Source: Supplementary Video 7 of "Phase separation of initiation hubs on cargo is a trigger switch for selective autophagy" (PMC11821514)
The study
The authors use budding yeast and human cells to ask how the autophagy machinery is recruited to selective cargo, and whether the strength of cargo–receptor binding matters for this.

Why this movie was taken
It is one of twelve time-lapse examples of the scaffold protein Atg11 in living, growing (mid-log phase) yeast at room temperature. Cells carry GFP–Atg11, BFP–Ape1 at endogenous level and extra untagged Ape1 induced with 50 µM CuSO4, which gives enlarged particles of the cargo Ape1. Green is GFP–Atg11. Magenta is most likely Vac8–mCherry, a vacuole membrane protein; the caption does not name the colours, so this is inferred from the figure legends. BFP–Ape1 does not seem to be displayed. Single panel, 80 × 80 pixels. The methods give 20 s between frames for the kymograph time-lapses, which probably applies here; there is no printed clock or scale bar. The file holds 133 frames, only about 38 of them distinct.

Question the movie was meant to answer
How is the GFP–Atg11 signal distributed, does it change over time, and how does it lie relative to the magenta signal?

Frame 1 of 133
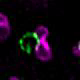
The cargo here is Ape1, a vacuolar peptidase precursor that growing yeast deliver by the Cvt pathway, a selective form of autophagy. From other work, Ape1 dodecamers condense into a particle, the receptor Atg19 coats its surface, and the scaffold Atg11 binds Atg19. Atg11 then gathers Atg9 vesicles and activates Atg1 kinase, so that a membrane forms around the cargo next to the vacuole, where Vac8 helps anchor the machinery. Overproduced Ape1 makes a particle too large to be readily enclosed, which spreads the surface out enough to ask whether Atg11 stays fixed where it binds or can move and concentrate at a site of phagophore initiation.

At the start, Atg11 already coats much of the particle, forming a shell around a dark interior that is probably the undisplayed Ape1. The coat is uneven: Atg11 is dense in patches on the vacuole-facing side and in another on the far side, with a gap underneath and a strand that seems to dip inward, perhaps a fold in the particle surface. The particle abuts a two-lobed vacuole, and Atg11 overlaps the presumed Vac8 signal along the contact, though at this resolution overlap shows closeness, not binding. Vac8 is strongest between the lobes, probably where vacuole membranes meet. Atg11 is therefore not yet confined to the contact.

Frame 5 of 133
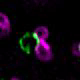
Atg11 still coats the particle both beside the vacuole and on the far side, so its contact with the vacuole has not yet drawn the scaffold into one site. This interval is probably only one acquisition step, about 20 s. Within the coat, the vacuole-facing patches now read as a more continuous arc, while Atg11 is thinner at the top of the particle, next to that arc. Atg11 may be sliding along the surface with weakly held receptors, or exchanging with the cytosol, but a slight turn of the particle or a focus shift would look the same, and one step cannot separate these.

The inward strand is shorter and now joins the far-side coat at its base, which fits a fold or edge of the same shell better than a separate structure. The vacuole keeps its two lobes, and Vac8 stays strongest between them, beside the Atg11 arc rather than within it.

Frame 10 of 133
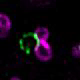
Atg11 is still spread over much of the cargo, but its arrangement on the free surface changes within what is probably a single acquisition step (about 20 s), while the arc along the vacuole persists. The thin stretch at the top is now bridged by a faint band of Atg11, so the earlier thinning there was not the start of a lasting withdrawal toward the vacuole. A new gap separates this band from the far-side patch, and the inward strand has largely gone, leaving a compact Atg11 dot near its base.

Breaks appear and close while neighbouring patches stay roughly in place, which argues against simple in-plane rotation and fits Atg11 moving with mobile receptors or exchanging with the cytosol. However, the lower vacuole lobe's rim is also clearer, so a focus shift could contribute. The dot may be clustered Atg11 or a slice through the fold; nothing yet identifies it as an initiation site. Vac8 remains strongest between the lobes, beside the steadier Atg11 arc.

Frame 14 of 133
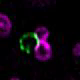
Atg11 keeps redistributing on the free surface of the cargo while staying in place along the vacuole. In this single acquisition step, probably about 20 s, it fills the gap between the top band and the far-side patch, so the coat now runs almost unbroken from the contact round to the underside. Within the far-side patch the densest Atg11 moves from the upper to the lower end, and the dot dims and rejoins the coat. So the dot does not behave like a stable initiation site and is more likely a transient cluster or part of the fold.

Along the vacuole, Atg11 evens out from a dense upper patch into a smoother arc. This fits lateral movement with mobile receptors, though exchange with the cytosol remains possible. Vac8 also changes, its strong signal spreading up one side of the upper lobe, so a focus shift may contribute. Only the underside facing the lower lobe stays clearly bare, and Atg11 shows no net shift toward the vacuole.

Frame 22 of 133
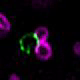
Atg11 gathers again at the upper end of its arc along the vacuole, beside the upper lobe, while the coat over the top of the cargo thins to a faint band. This happens mainly in the first of probably two acquisition steps (about 40 s in all) and persists through the second. The pairing would fit Atg11 sliding with mobile receptors from the top toward the contact. However, the dense patch resembles the one that had evened out earlier, so this may be fluctuation rather than progressive clustering. The far-side patch remains, so no single initiation site has formed.

The inward strand returns faintly, then fades, but the spot at its base stays put, so calling it transient was premature; a persistent fold or edge of the shell fits better.

Vac8 recedes from the side of the upper lobe and sharpens around the lower lobe, including next to the cargo. Neighbouring vacuoles change outline too, so a focus shift probably contributes.

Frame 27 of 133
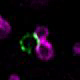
Atg11 holds its dense cluster at the upper end of the vacuole-facing arc for a further acquisition step, probably about 20 s, with no clear change in how far the dense stretch reaches along the contact. Because the cluster has persisted over several acquisitions, a local preference for this site looks somewhat more likely than a passing fluctuation. Contact with the vacuole may retain mobile receptor–Atg11 complexes there, but this is a guess. The far-side patch keeps its dense lower end and the faint coat over the top persists, so Atg11 is not visibly being drained from the free surface.

The inward strand disappears again, while the spot at its base dims and is linked to the far-side patch by a faint band, as happened earlier. This recurrence fits a fold or edge passing in and out of focus.

Vac8 extends from the junction onto the lower lobe's shoulder, away from the cargo, as that lobe's rim dims. A neighbouring vacuole also blurs, so focus probably contributes.

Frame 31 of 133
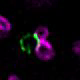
Atg11 stays concentrated on the vacuole side of the cargo while its coat on the free surface becomes patchier, again over what is probably one acquisition step, about 20 s. The cluster beside the upper lobe persists and looks more compact, with Atg11 still running below it along the contact into the lower lobe's shoulder. Over the top, the faint band separates from both this cluster and the far-side patch, whose lower end dims so that Atg11 is more even along it. Retention of mobile receptor–Atg11 complexes at the contact remains possible, but similar gaps have closed before, so this is not yet net transfer toward the vacuole.

The inward strand returns just as the band linking its base to the far-side patch fades, an alternation that fits a fold seen at different depths. A neighbouring vacuole's rim sharpens while the lower lobe's blurs, so focus or vacuole movement probably contributes. Vac8 remains strongest at the junction and adjoining shoulder.

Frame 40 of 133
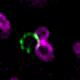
Atg11 rejoins over the top of the cargo, so the recent gap did not mark lasting withdrawal toward the vacuole. The top band reconnects with the vacuole-side cluster and strengthens in the first of probably two acquisition steps (about 40 s in all), then holds roughly steady. In the second step, the cluster loses its compact look as Atg11 thins along the contact near the junction, although its upper end stays dense. The contact thus stays enriched while its scaffold rearranges, which fits mobile receptor–Atg11 complexes partly retained there; exchange with the cytosol remains possible. On the far side, the densest Atg11 is now at the upper end of the patch, so that surface has not been emptied.

The inward strand shortens to its basal spot without a clear band returning to the far-side patch, which weakens the alternation I described, though a fold remains plausible. Vac8 fades along the shoulder but stays strong at the junction; the lower lobe's sharper rim suggests that focus contributes.

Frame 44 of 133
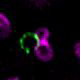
Atg11 remains enriched along the vacuole contact while redistributing on the free surface, in what is probably one acquisition step (about 20 s). The upper end of the contact arc stays dense, while the stretch toward the lower lobe dims slightly and becomes less even. On the far side, Atg11 spreads from its dense upper end along the patch, and the coat is nearly continuous over the top to the contact.

The spot at the base of the former inward strand brightens and stays separated from the far-side patch by a narrow gap. It is now as conspicuous as the patches beside it, so Atg11 still occupies several sites. Gain there could reflect mobile receptor–Atg11 complexes collecting at a fold, or recruitment from the cytosol, but a focus change could also sharpen it: Vac8 fades on the lower lobe's shoulder and strengthens along the upper lobe's outer side, and neighbouring vacuoles change too.

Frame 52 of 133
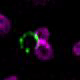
Atg11 keeps fluctuating around a stable pattern over probably two acquisition steps (about 40 s in all), with its dense cluster beside the upper vacuole lobe persisting throughout. Along the rest of the contact, Atg11 and Vac8 overlap more strongly down to the lower lobe in the first step, then this stretch thins again in the second. The upper contact thus seems to retain the scaffold better than the lower, perhaps because receptor–Atg11 complexes are held there, though the movie does not show what holds them.

The basal spot first dims as a faint band joins it to the far-side patch, then becomes compact and bright as the band disappears. I discounted this alternation too readily at frame 40. Mobile complexes may gather into the spot and spread out again, but a fold crossing the focal plane would look similar. The far-side patch remains and the top coat only fades slightly, so Atg11 shows no net collapse into one initiation site. Vac8 stays strongest at the junction while its signal on the lower lobe's shoulder returns.

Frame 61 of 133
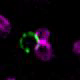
Atg11 on the free surface now breaks into smaller clusters while its enrichment beside the upper vacuole lobe persists, over probably two acquisition steps (about 40 s in all). In the first step, the dense upper end of the far-side patch evens out, as Atg11 strengthens over the top and the contact cluster stretches into a smoother arc. In the second, the far-side patch dims and a compact dot remains above it, while the top band weakens again and the basal spot brightens. Because the basal spot and contact stay bright, bleaching alone does not explain the far-side loss. Mobile receptor–Atg11 complexes may be collecting at these sites, but cytosolic exchange or a focus shift could contribute.

The basal spot stays bright even as a faint link to the far-side patch returns, so it does not simply alternate with that band, as I proposed. Along the lower contact, Atg11 rises in the first step and holds in the second, though it stays well below the level beside the upper lobe. Vac8 stays strongest at the junction.

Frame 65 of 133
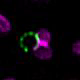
Atg11 on the free surface now sits in a chain of small clusters, while its dense stretch beside the upper vacuole lobe persists, in what is probably one acquisition step (about 20 s). The dot above the far-side patch dims as denser spots appear on either side of it, in the top band and at the upper end of the patch. This would fit receptor–Atg11 complexes regrouping locally, but exchange with the cytosol remains possible. The basal spot stays bright and lies closer to the far-side patch. The free-surface clusters are displaced the same way around the cargo by roughly 10°, and the contact arc by a few degrees in the same sense, so a turn of the particle probably contributes, though it would not explain the dimming. The vacuole junction shifts around the cargo by a similar angle, so cargo and vacuole may be turning together.

Along the lower contact, Atg11 forms a smoother, more continuous arc overlapping Vac8; similar gains have not always lasted. Vac8 remains strongest at the junction, while the lower lobe's blurred rim suggests a focus shift.

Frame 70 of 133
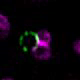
Atg11 on the free surface separates into more distinct clusters while its dense contact stretch slides along the vacuole toward the Vac8-rich junction, in what is probably one acquisition step (about 20 s). The dim spot above the far-side patch brightens into a compact dot with gaps on either side, while the dense top spot becomes a weaker band running into the contact arc. The far-side patch evens out, and the basal spot dims slightly and stands apart again.

The contact stretch shifts by roughly 8° around the cargo, in the same sense as the previous turn, while the free-surface coat as a whole moves only about 2°. A further turn of the particle alone would therefore not account for it, and Atg11 may be redistributing along the contact itself, though the shift is close to the resolution limit. The opposite brightness changes on the free surface suggest receptor–Atg11 complexes regrouping locally, or exchange with the cytosol.

Along the lower contact, Atg11 thins again slightly. Vac8 stays strongest at the junction; the lower lobe's clearer rim suggests a focus shift.

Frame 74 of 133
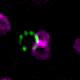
Atg11 on the free surface continues to resolve into separate clusters while the dense contact stretch now lies at the junction end of the upper lobe, over what is probably one acquisition step (about 20 s). The weak top band condenses into a compact spot, thinning where it met the contact arc, and the dot beside it dims slightly. The far-side patch keeps its upper part but fades at its lower end, next to a rounder basal spot. Such local gathering fits mobile receptor–Atg11 complexes coalescing into small clusters, though cytosolic exchange could contribute. Any further turn of the coat is only a few degrees, too little to explain these brightness changes.

This broken pattern has now lasted several acquisitions, longer than earlier gaps, yet Atg11 still occupies several sites rather than one initiation site.

At the contact, Atg11 narrows to a short rod ending at the Vac8-rich junction. It is now denser beside the junction than beside the upper part of the lobe, where the cluster had sat for most of the movie so far. Below the junction, only weak Atg11 overlaps Vac8 along the lower lobe. The preferred site thus seems to have shifted along the contact, perhaps by sliding of receptor–Atg11 complexes, perhaps partly because the particle turned.

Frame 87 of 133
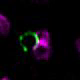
Atg11 reconnects its separate clusters into an almost continuous coat over probably three acquisition steps (about 60 s in all), so the broken pattern was a longer-lived fluctuation, not the start of lasting condensation. In the first step, the top spot rejoins the contact cluster, which stretches down past the Vac8-rich junction. In the second, the far-side patch condenses into a bright dot, while the top spots begin to merge. In the third, the top evens into a dimmer band and a thin strand links the far-side dot to the basal spot, leaving only the underside bare.

The basal spot persists throughout and is, for now, joined to the rest of the shell. Clusters forming and dispersing side by side fit mobile receptor–Atg11 complexes, though cytosolic exchange or focus could contribute. The contact stays the most enriched stretch, with its densest Atg11 close beside the Vac8-rich junction, and Atg11 reaches the lower lobe again, but similar extensions have receded before. The free surface still holds Atg11, so there is no net collapse onto the vacuole side.

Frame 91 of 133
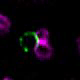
Atg11 breaks up again on the far side of the cargo while staying continuous from the top into the vacuole contact, over what is probably one acquisition step (about 20 s). The bright far-side dot dims into a weak, slightly elongated patch, with a gap opening above it. The strand below it vanishes, and the basal spot becomes rounder and isolated. The near-continuous coat was therefore short-lived. The basal spot does not brighten and if anything dims, so the strand's Atg11 did not obviously collect there; it may have spread along the surface, left for the cytosol or moved out of focus.

At the contact, Atg11 stays dense along the lower part of the upper lobe down to the Vac8-rich junction, while its extension onto the lower lobe fades, leaving mainly Vac8 along that rim. This repeats the weaker retention seen there before. However, the rims of both the lower lobe and a neighbouring vacuole sharpen, so a focus shift probably contributes.

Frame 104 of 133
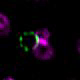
Atg11 trades places between neighbouring sites on the far side of the cargo while its dense contact stretch settles beside the Vac8-rich junction, over probably three acquisition steps (about 60 s in all). In the first step the far-side patch fills into a rod as the basal spot dims. In the second the patch shrinks as the spot brightens, and in the third the patch returns as a bright dot with a smaller one below it while the spot dims again. This repeated opposition favours mobile receptor–Atg11 complexes passing between adjacent sites, although focus shifts could produce it too, since the vacuole rims also change.

At the contact, Atg11 thins beside the upper part of the upper lobe, mainly in the first and third steps, but stays dense beside the junction, where it is now about twice as strong. In the third step the dense stretch shifts roughly 10° around the cargo toward the junction while the free-surface coat does not turn, so rotation of the whole particle does not explain it. Redistribution of receptor–Atg11 complexes along the contact would. A weak tail continues onto the lower lobe, overlapping Vac8, without clear lengthening. The top band looks cut off from the contact cluster at the end, but this gap is too sharp to trust in such a compressed file, and Atg11 still occupies the free surface.

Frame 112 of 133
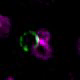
Atg11 runs over the top of the cargo into its vacuole-side cluster again, so the separation seen at the previous note did not last, over probably two acquisition steps (about 40 s in all). In the first step the top band dims and splits. Its inner part joins the contact cluster, and a small dot remains on the far side of the gap. In the second step the inner part strengthens into a curved band as the dot fades.

On the far side, little changes at first. Then the bright dot and the smaller one below it even out into a dimmer strip while the basal spot brightens. This repeats their opposition and again fits mobile receptor–Atg11 complexes passing between neighbouring sites, but the lower lobe's rim sharpens in the same step, so focus may contribute.

The contact cluster stays densest beside the Vac8-rich junction, with about half as much Atg11 farther up along the upper lobe. Its tail over the lower lobe thins in the first step and recovers in the second. Atg11 retention thus remains strongest next to the junction, without emptying the free surface.

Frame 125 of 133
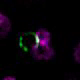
Atg11 stays densest at the vacuole contact while gathering and spreading on the far side of the cargo, over probably three acquisition steps (about 60 s in all). In the first step the far-side strip strengthens and joins the basal spot, which dims. In the second the strip breaks into two weaker dots, and in the third these brighten and fuse into a rod. The basal spot barely changes in that last step, so exchange with it alone cannot explain the rod, as I had favoured. Mobile receptor–Atg11 complexes may also arrive from elsewhere on the surface, or Atg11 from the cytosol, though the lower lobe's rim blurs, so focus may contribute.

Over the top, Atg11 collects into a spot near the contact, then thins to a faint band still joined to it. The contact cluster shortens, then lengthens again and overlaps Vac8 more as the junction's Vac8 dims. Atg11 thus remains enriched there without leaving the free surface.

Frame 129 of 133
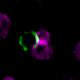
Atg11 spreads out from its far-side rod while the coat near the vacuole contact fills in, over what is probably one acquisition step (about 20 s). The rod formed in the previous interval dims and a faint band links it to the basal spot, which becomes slightly more compact but not clearly brighter. The rod's loss therefore has no obvious matching gain next door. Mobile receptor–Atg11 complexes may have spread thinly over the surface, or Atg11 may have left for the cytosol.

Over the top, Atg11 gathers again where the coat meets the contact, leaving a thin, patchy band beyond. Such gathering has reversed before, so it is not yet transfer toward the vacuole. The contact cluster stays densest beside the Vac8-rich junction while Atg11 also strengthens farther up along the upper lobe, and its tail extends along the lower lobe's rim with a denser end. Vac8 brightens at the junction, but the rims of the lower lobe and a neighbouring vacuole also sharpen, so focus probably contributes.

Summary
In the Cvt pathway, known from other work, the receptor Atg19 coats an Ape1 particle and binds Atg11, which recruits the machinery that forms a membrane around the cargo; Vac8 binds clustered Atg11 and so draws the cargo to the vacuole (PMC8664900). Here the particle is oversized and abuts a two-lobed vacuole. Over about 10 minutes (31 distinct acquisitions, assuming 20 s steps), Atg11 forms an incomplete, uneven coat that keeps rearranging. An inward strand comes and goes early. On the free surface, patches form, disperse and reform within 20–60 s: separate clusters at frames 61–74 (about 4.7–5.7 min), a nearly continuous coat at frame 87 (about 6.7 min), then broken again. The contact stays the densest stretch, but its densest part moves: it lies beside the upper lobe until about frame 57 and beside the Vac8-rich junction from about frame 70, most clearly from frame 104. By frame 129 the top coat is thin, but the far side keeps Atg11. Mobile receptor–Atg11 complexes would explain this, though cytosolic exchange, a partial turn of the particle and focus shifts remain possible. The particle is not visibly delivered into the vacuole.

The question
The movie answers this partly. The distribution is clear: Atg11 lies along the particle's rim in patches, with a lasting enrichment at the vacuole contact (frames 1, 27, 61, 87 and 129). It also changes over time: free-surface patches appear, fade and rejoin, while the contact stays enriched. Relative to the presumed Vac8, Atg11 overlaps the vacuole rim at the contact. Its densest part starts well above the brightest Vac8, at the junction between lobes, and ends close beside it, with the distance between them about 40% shorter. The contact's share of the coat's signal rises from about 45% to 55%. The top coat loses most of its signal while the basal spot, after its early dimming, keeps about the same level, so uniform bleaching does not explain the pattern. Clipped display levels, focus and compression prevent calling this steady transfer. One optical plane shows neither how Atg11 moves nor whether it binds Vac8.

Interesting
1. Atg11 at neighbouring far-side sites often changes in opposite directions: across the nine steps from frame 91, patch and basal spot change inversely (rank correlation about −0.7), though not in every step. Clusters may share a mobile pool. Confidence is low to moderate. Bleaching one patch during fast three-dimensional imaging, with labelled Atg19, would separate surface diffusion from cytosolic exchange.

2. The underside facing the lower lobe stays almost bare of Atg11 throughout (frames 1–129). Receptor may be absent there, another structure may cover it, or the coat may lie out of focus. The gap is clear in this plane; its cause is uncertain. Z-stacks with displayed Ape1 and labelled Atg19, or correlative electron microscopy, would show which.

3. The dense contact Atg11 shifts toward the Vac8-rich junction (compare frames 27, 74 and 108). The free-surface coat turns the same way, mostly at frames 61–74, but ends only about 15° from its early position against about 35° for the contact, so rotation explains only part. The junction may be a favourable membrane domain, or the closest point of contact. Confidence is moderate for the shift, low for the cause. Vac8 deletion or Atg11 mutants, with labelled Atg13 or Atg9 and a nuclear-envelope marker to identify the junction, would test this.

